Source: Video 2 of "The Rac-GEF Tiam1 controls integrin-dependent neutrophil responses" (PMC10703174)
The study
The authors compare primary bone-marrow neutrophils from wild type and Tiam1-knockout mice and test what Tiam1 does in neutrophil adhesion, migration, the cytoskeleton and antibacterial responses.

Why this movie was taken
To follow F-actin in live cells of both genotypes in the same sample. All neutrophils carry RubyLifeact, which labels F-actin (red, left panel). Wild type cells were also stained with CellTracker (purple, right panel) and mixed 1:1 with unstained Tiam1-knockout cells, so a cell bright in both panels is wild type and one bright only in red is knockout. Cells were plated on the integrin ligand pRGD with 0.75 µM of the chemoattractant fMLP, with no gradient described. Widefield fluorescence, 100x oil objective. The methods state 20 min from first adhesion, one frame per 10 s; this file has 61 frames, so its interval or duration is unsure. Scale bar length not given.

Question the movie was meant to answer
How are cell shape, movement and F-actin distribution over time in neutrophils with and without Tiam1 on pRGD?

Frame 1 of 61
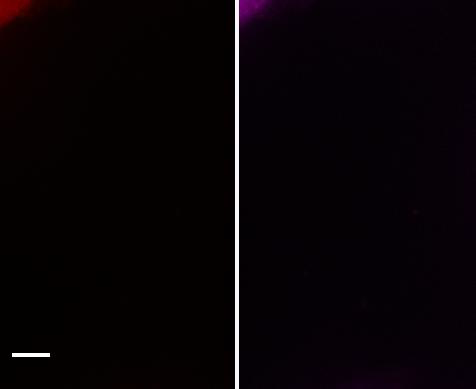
Neutrophils crawl by building branched F-actin at the front, while integrins grip the substrate and actomyosin retracts the rear. From other work, fMLP binds a Gi-coupled receptor that drives Rac activation through several Rac-GEFs. Rac-GTP then promotes Arp2/3-dependent actin assembly in the leading edge, and integrins engaged on ligands such as pRGD feed back onto the same pathway. Tiam1 is one of these Rac-GEFs, so its loss could change spreading, polarity or detachment, by lowering Rac activity or by shifting which pool of Rac is used. It need not act simply as an activator here: the study's companion FRET movies are presented as showing that Tiam1 limits Rac activity in adherent neutrophils. Because fMLP is presented without a designed gradient, cells should polarise and wander rather than move in one shared direction. Mixing both genotypes on one surface exposes them to the same ligand and stimulus.

At this moment almost all of the pRGD surface in view is unoccupied. One wild type neutrophil, positive for both Lifeact and CellTracker, lies partly inside the upper left corner of the field. Too little of it is visible to judge its polarity or F-actin distribution. A faint CellTracker haze at the bottom edge probably comes from another wild type cell that is out of focus or beyond the field. No Tiam1-knockout cell can be identified yet, so the genotypes cannot be compared.

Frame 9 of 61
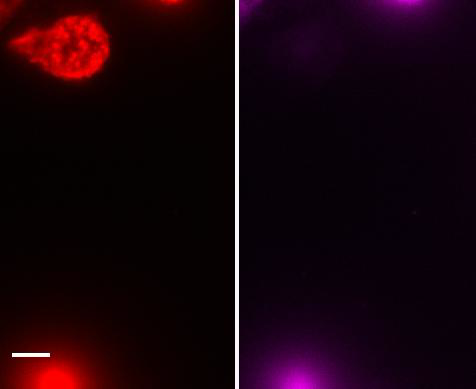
A Tiam1-knockout neutrophil attaches and spreads, so integrin-driven actin assembly can proceed without this Rac-GEF. This fits other work, where Tiam1 was dispensable for the initial spreading of mouse neutrophils on pRGD and for their Rac activity during it (PMC10293741). The cell first shows as an out-of-focus Lifeact signal, probably while settling from suspension. It then becomes a sharp, angular contact whose footprint more than doubles as it flattens. Its CellTracker signal is only a faint haze, probably autofluorescence or spillover.

Spreading is uneven: one side stays almost fixed while the opposite side keeps advancing and tapers into a pointed extension, so this looks more like protrusion than a tail left behind. F-actin also resolves into many small foci and a bright rim. The foci could be adhesion-linked actin clusters or folds of the lower cortex; Lifeact alone cannot tell.

A CellTracker-positive wild type cell passes close beside it around frame 5 and stops at the upper edge, and another appears at the lower edge. Both are still blurred and probably above the surface, so their spreading cannot be compared yet. The wild type cell in the corner draws back slightly, losing about a third of its visible area.

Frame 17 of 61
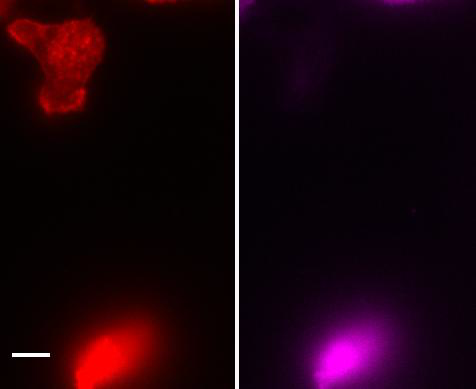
The Tiam1-knockout neutrophil now runs two protrusions at once, so it can open new fronts without this Rac-GEF but has not settled on one. Its earlier extension first draws back and widens from a point into a rounded lobe, then reaches out beyond the edge of the field for about three frames before pulling back, which supports protrusion over a tail. On the way it comes close to the wild type cell in the corner, so contact between the two may matter for what it does next. Meanwhile a second front starts as a small point on the side facing the open surface and advances into a broad, blunt lobe. F-actin is concentrated along that lobe's edge by the end, as expected for branched actin assembly at a leading edge. The margin between the lobes becomes concave, probably under cortical tension. With uniform fMLP, competing fronts can also form in normal neutrophils, so this is not yet a Tiam1 phenotype. The foci in the body have dimmed, through actin turnover, thinning or bleaching.

The lower wild type cell first slides along the field edge by more than its own width in three frames while out of focus, so it is probably drifting rather than crawling. It then elongates into view with one end sharpening while the rest stays blurred, probably anchoring there with its body still raised. Its stronger Lifeact glare therefore cannot be read as more F-actin.

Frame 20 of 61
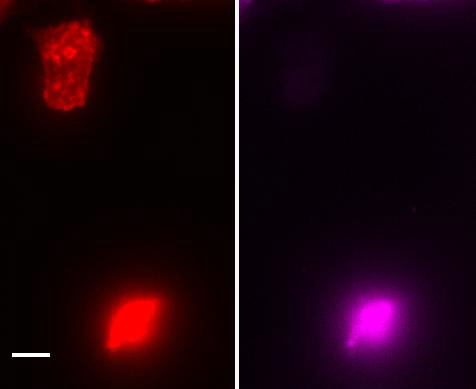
The Tiam1-knockout neutrophil resolves its two competing protrusions by withdrawing one, so it can still choose an axis without this Rac-GEF. Its older lobe tapers and is almost gone within three frames, probably through falling Rac activity and actomyosin contraction there; its earlier approach to the corner wild type cell leaves contact as another possible trigger. The surviving lobe broadens toward the body's width but does not advance, leaving a short column that is polarised in shape without travelling. Its F-actin foci brighten again and coarsen, mostly behind the lobe, so bleaching alone cannot explain their earlier dimming.

The lower wild type cell shifts by about one scale bar in three frames. It extends a thin point ahead, then its narrow rear pulls in from the field edge, leaving a compact, spindle-shaped body. That body is still out of focus, so this fast shift may be a loosely held cell swinging over and pulling free of its attachment rather than crawling. The sharp end I called an anchor behaves like a tail, now released and drawn in. Lifeact and CellTracker are both intense in this thick body, so its F-actin level still cannot be compared with the flatter knockout cell.

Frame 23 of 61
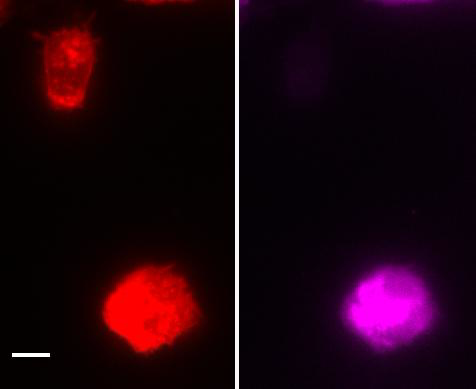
The wild type neutrophil commits to spreading, probably because new integrin contacts with pRGD now support actin assembly around most of its margin. It first draws its leading point back and rounds up, then flattens so fast that its footprint roughly triples within two frames. By the end, the side away from the old tail is a thin, ruffled sheet with grainy F-actin. CellTracker, which fills the cytoplasm, dims there and stays strong in the thicker body opposite, so the cell is thinning asymmetrically, perhaps setting up a front. The tail was not fully retracted at the last note: a small knob persists through rounding and is lost during spreading.

The Tiam1-knockout neutrophil instead contracts slightly. Its older end withdraws, leaving thin spikes that are probably retraction fibres still stuck to the ligand. A spike at the opposite end is gone one frame later, and F-actin gathers there as a band without advance. These cells are at different stages, so this contrast is not yet a genotype effect.

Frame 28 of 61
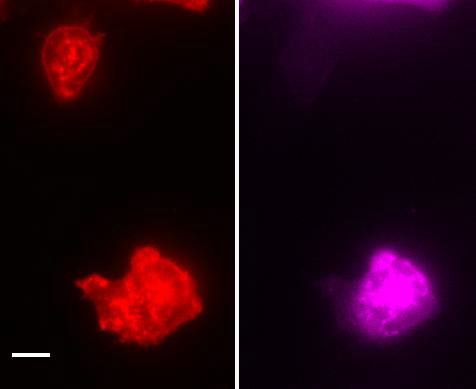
The wild type neutrophil turns its general spreading into competing protrusions, probably as Rac activity and cortical tension become uneven around the margin. It first flattens further, its actin-rich rim becoming clear as the middle thins. Two lobes then push out with a concave margin between them. CellTracker fills both at first, but drains from one within a frame as cytoplasm gathers in the body and the other lobe. The drained lobe remains as a narrow, F-actin-rich arm, so it is probably collapsing or held by adhesions rather than leading. The thin sheet I thought might become a front gained little ground, and the body hardly travels.

The Tiam1-knockout neutrophil reverses its shape. Its former front draws to a spike, loses its F-actin band and retracts into a taper, while the fibre-bearing end rounds and broadens. Its foci merge into curved strands, perhaps cortical folds. Both genotypes therefore remodel without sustained travel here; one cell of each cannot show a Tiam1 effect.

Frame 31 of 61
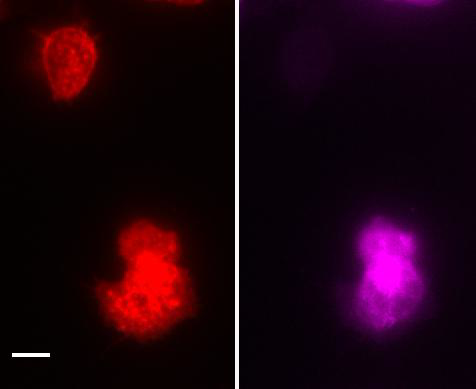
The wild type neutrophil resolves its competing protrusions and polarises, probably because Rac-driven actin assembly now favours one lobe while contraction rises elsewhere. The CellTracker-filled lobe advances in each frame and widens from a knob into a broad front, while the F-actin-rich arm shortens to a stub, supporting collapse rather than leading. The sides draw in, and the thick cytoplasmic mass shifts toward the neck behind the new front, leaving thinner cytoplasm at the rear. That rear has barely moved, so the cell is elongating more than travelling, probably because adhesions still hold it. Lifeact is strongest over the thick neck and shows no sharp rim at the front. The blurred front may be raised off the pRGD, so pressure-driven swelling could contribute alongside actin assembly.

The Tiam1-knockout neutrophil stays in place with little change in outline. Its actin strands break into fine foci within a frame or two, showing continued turnover or unfolding cortex, while spikes still fringe its broad end.

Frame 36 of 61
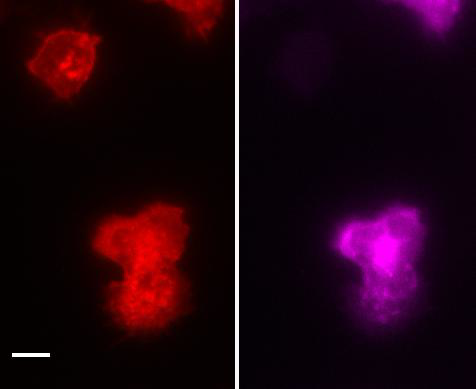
The wild type neutrophil moves its contents into the new front, but that front then splits, so its polarity holds along the cell axis while its steering stays unsettled. The front first widens, then divides into a forward lobe and a side lobe. The dense CellTracker mass passes from the neck into their base, with a second concentration in the side lobe's tip. Behind it the rear narrows, loses the F-actin-rich stub and keeps only patchy cytoplasm, but its far edge barely retracts, probably held by adhesions. The front margins become sharper, suggesting that the lobes are settling onto pRGD and weakening my idea of a raised, mainly swelling front.

The Tiam1-knockout neutrophil starts a fresh protrusion from its flank. A thin spike appears within one frame, gains an F-actin-rich tip, then fills into a broad corner, probably as branched actin assembles around it. F-actin also clumps centrally, but the body stays put.

Another wild type cell advances a ruffled lobe from the upper edge; its polarity cannot yet be judged.

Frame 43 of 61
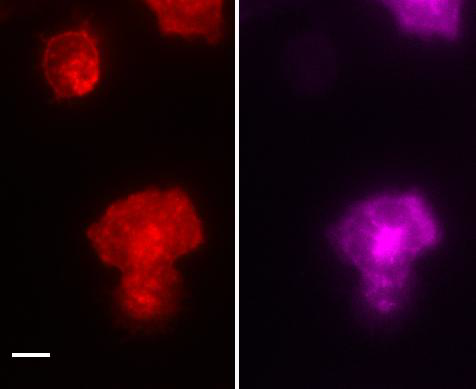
The wild type neutrophil settles its steering by merging its two lobes into one broad front. The forward lobe keeps advancing while the side lobe falters, then the cleft between them fills over a few frames, leaving a fan. This is what continuous branched actin assembly along one leading edge would produce. CellTracker fades from the side lobe's tip and stays dense at the fan's base, so the front is probably thinning into a sheet, further weakening swelling as its main driver. The rear narrows markedly and gathers a bright F-actin patch, suggesting actomyosin contraction, and its far edge now follows roughly two-thirds as far as the front advances. The cell is therefore beginning to travel rather than only stretching.

The Tiam1-knockout neutrophil loses its flank corner within two frames and contracts into a small oval, about half the footprint it had while spreading. Its F-actin reorganises strikingly: a thin cortical ring outlines the cell, the spiked half becomes dim inside, and a dense mass of F-actin gathers in the opposite half, about one and a half times as bright. It thus holds a clear asymmetry without a new front, although a thicker body there would add to the contrast. In other work, mouse neutrophils contract during stalling phases of migration, Tiam1-deficient ones included (PMC10293741), so this rounding may be a normal pause.

The upper wild type cell also broadens its advancing lobe, but too much of it lies beyond the field to measure its spread. The lower wild type cell covers nearly three times the knockout's area, a suggestive contrast but too few cells to assign to Tiam1.

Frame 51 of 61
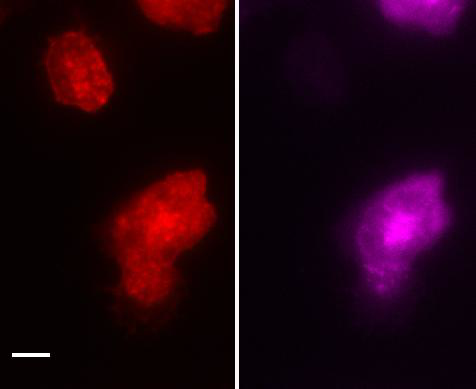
The wild type neutrophil turns while it keeps travelling, because loss of one flank and continued release of the rear accompany its advancing front. The fan narrows as its far flank blurs and draws in, probably peeling off pRGD, while the opposite corner extends. Rac-driven actin assembly has probably become biased to that side, turning the cell without any designed gradient. A notch opens in the new front and persists, so its edge is not uniform. The dense CellTracker mass moves after the front, and the rear follows about half as far as the leading corner gains. The rear F-actin patch disperses and faint strands trail behind, probably retraction fibres left as adhesions yield to contraction.

The Tiam1-knockout neutrophil re-expands from the side where its F-actin foci had gathered, so that asymmetry did precede a front. That side first forms a corner, then a blunt end; foci spread through the body and the rear spikes shorten, but the rear stays put. It therefore elongates without clear translocation. The upper wild type cell makes no net advance, so stalling is not confined to the knockout.

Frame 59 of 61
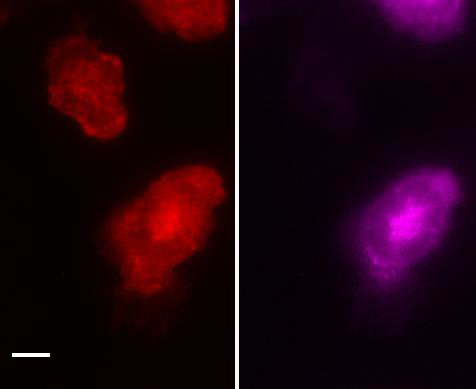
The Tiam1-knockout neutrophil builds its most convincing leading edge in some time, so sustained protrusion on pRGD does not strictly require this Rac-GEF. It first swells forward as a smooth oval, then divides into a forward lobe and a flank corner with a concave margin between them. The forward lobe keeps advancing, and F-actin lines its rim as the coarse foci in the body give way to a finer mesh, probably as branched assembly concentrates at the edge. Its front gains about 0.8 of a scale bar, while its dim, thin rear retreats only about a quarter as far, so the cell gains ground mainly by stretching, much as the wild type cell did earlier.

The wild type neutrophil slows. It fills the notch in its front and extends one rounded lobe. Its dense CellTracker mass shifts forward, while its rear shortens and its waist smooths out, leaving faint trailing material. Front and rear move together, but its body covers only about half the distance of the previous interval, and its front gains about a third as much as the knockout's. The upper wild type cell only ruffles its edge. The faster genotype in view has therefore switched, so any difference may lie in timing or coordination, and one well-followed cell per genotype cannot establish it.

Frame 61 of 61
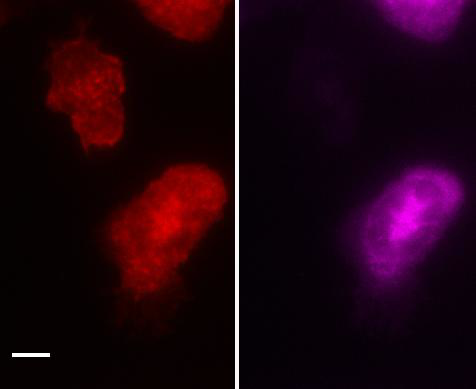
The Tiam1-knockout neutrophil keeps extending its forward lobe, so the movie ends with this cell polarised and protruding without this Rac-GEF. The lobe gains a little ground, flattens at its tip and keeps a thin F-actin rim, while coarser foci stay in the body. A spike appears at one corner in the last frame, either a small actin-driven protrusion or an attachment left as that margin draws in. The rear edge becomes concave between its spikes, probably as contraction pulls against remaining adhesions, but the cell still stretches more than it travels.

The wild type neutrophil broadens and rounds its front, and its dense CellTracker region lengthens toward it, but the rear hardly follows, so its coupled travel is intermittent. The upper wild type cell is essentially unchanged. Both genotypes can therefore spread, polarise and redistribute F-actin here; whether Tiam1 alters their speed or coordination needs measurements from many cells.

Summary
Neutrophils crawl by coupling Rac-driven branched actin assembly at the front to integrin grip and actomyosin retraction of the rear. That circuit is known from other work; this movie shows its outputs. Times are frame numbers. The companion ICAM1 movie of the same design is stamped at 10 s per frame, so these 61 frames probably span 10 min.

The Tiam1-knockout neutrophil attaches and spreads by frame 9, runs two protrusions by frame 17 and withdraws one by frame 20. It then reverses its shape and contracts to about half its peak footprint, gaining and losing a flank protrusion around frames 32-38. While rounded (36-46) it shows a cortical F-actin ring and a dense F-actin mass on one side. It re-expands from that side by frame 51 and ends with a sustained forward lobe and an F-actin rim, mostly stretching.

The wild type neutrophil shifts into view, releases its tail and spreads abruptly by frame 23. Its lobes compete at frame 28, one wins by frame 31, and the front splits (36) and merges into a fan (43), by when the rear has begun to follow. It keeps travelling as it turns (51), then slows by about half.

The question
The movie answers partly. Both genotypes spread, form competing protrusions, polarise and redistribute F-actin on pRGD (knockout: frames 9-20 and 51-61; wild type: 23-61). Tiam1 is therefore not strictly required for these steps, which fits other work where it was dispensable for initial spreading on pRGD and for the Rac activity during it (PMC10293741). The wild type cell ends up broader and gains about twice as much ground between frames 24 and 61, while the knockout cell rounds up and its fronts are short-lived until late. But from frame 51 the knockout's body moves nearly three times as far as the wild type's, and the other wild type cell stalls after frame 43. In the companion ICAM1 movie the contrast is opposite: an elongated knockout cell crosses the field while the control hardly travels. With one well-followed cell per genotype here, settling at different times, no Tiam1 effect is established. The F-actin patterns also differ, with a cortical ring and one-sided mass in the knockout and a finer, more even mesh with a passing rear patch in the wild type. Thicker bodies look brighter in widefield, so F-actin amounts cannot be compared.

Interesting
First, the wild type cell's dense CellTracker mass moves ahead of the cell's middle as the new front forms (by 33), then returns to mid-length by 51 as the rear catches up. It may be the nucleus or organelle-rich cytoplasm being carried forward early. The movement is clear, its identity uncertain; a live nuclear dye and a centrosome marker would resolve it.

Second, knockout F-actin gathers on one side by frame 40, and that side protrudes by frame 51. It could mark Arp2/3-rich sites or adhesions that prime a front, or simply a thicker body lying there. This is one event, so confidence is low to moderate. TIRF with paxillin or WASP markers, measuring the lag to protrusion in many cells of both genotypes, would test it.

Third, the knockout's spiked end remains anchored for long periods (23-61), moving only about a quarter as far as the front even at the end, which could mean slow adhesion release. Confidence in the spikes is good, but in a Tiam1 link low, because the wild type rear also lags. Interference reflection imaging, active-integrin staining and rear retraction rates across ligand densities would test it, with Tiam1 re-expression as a rescue.

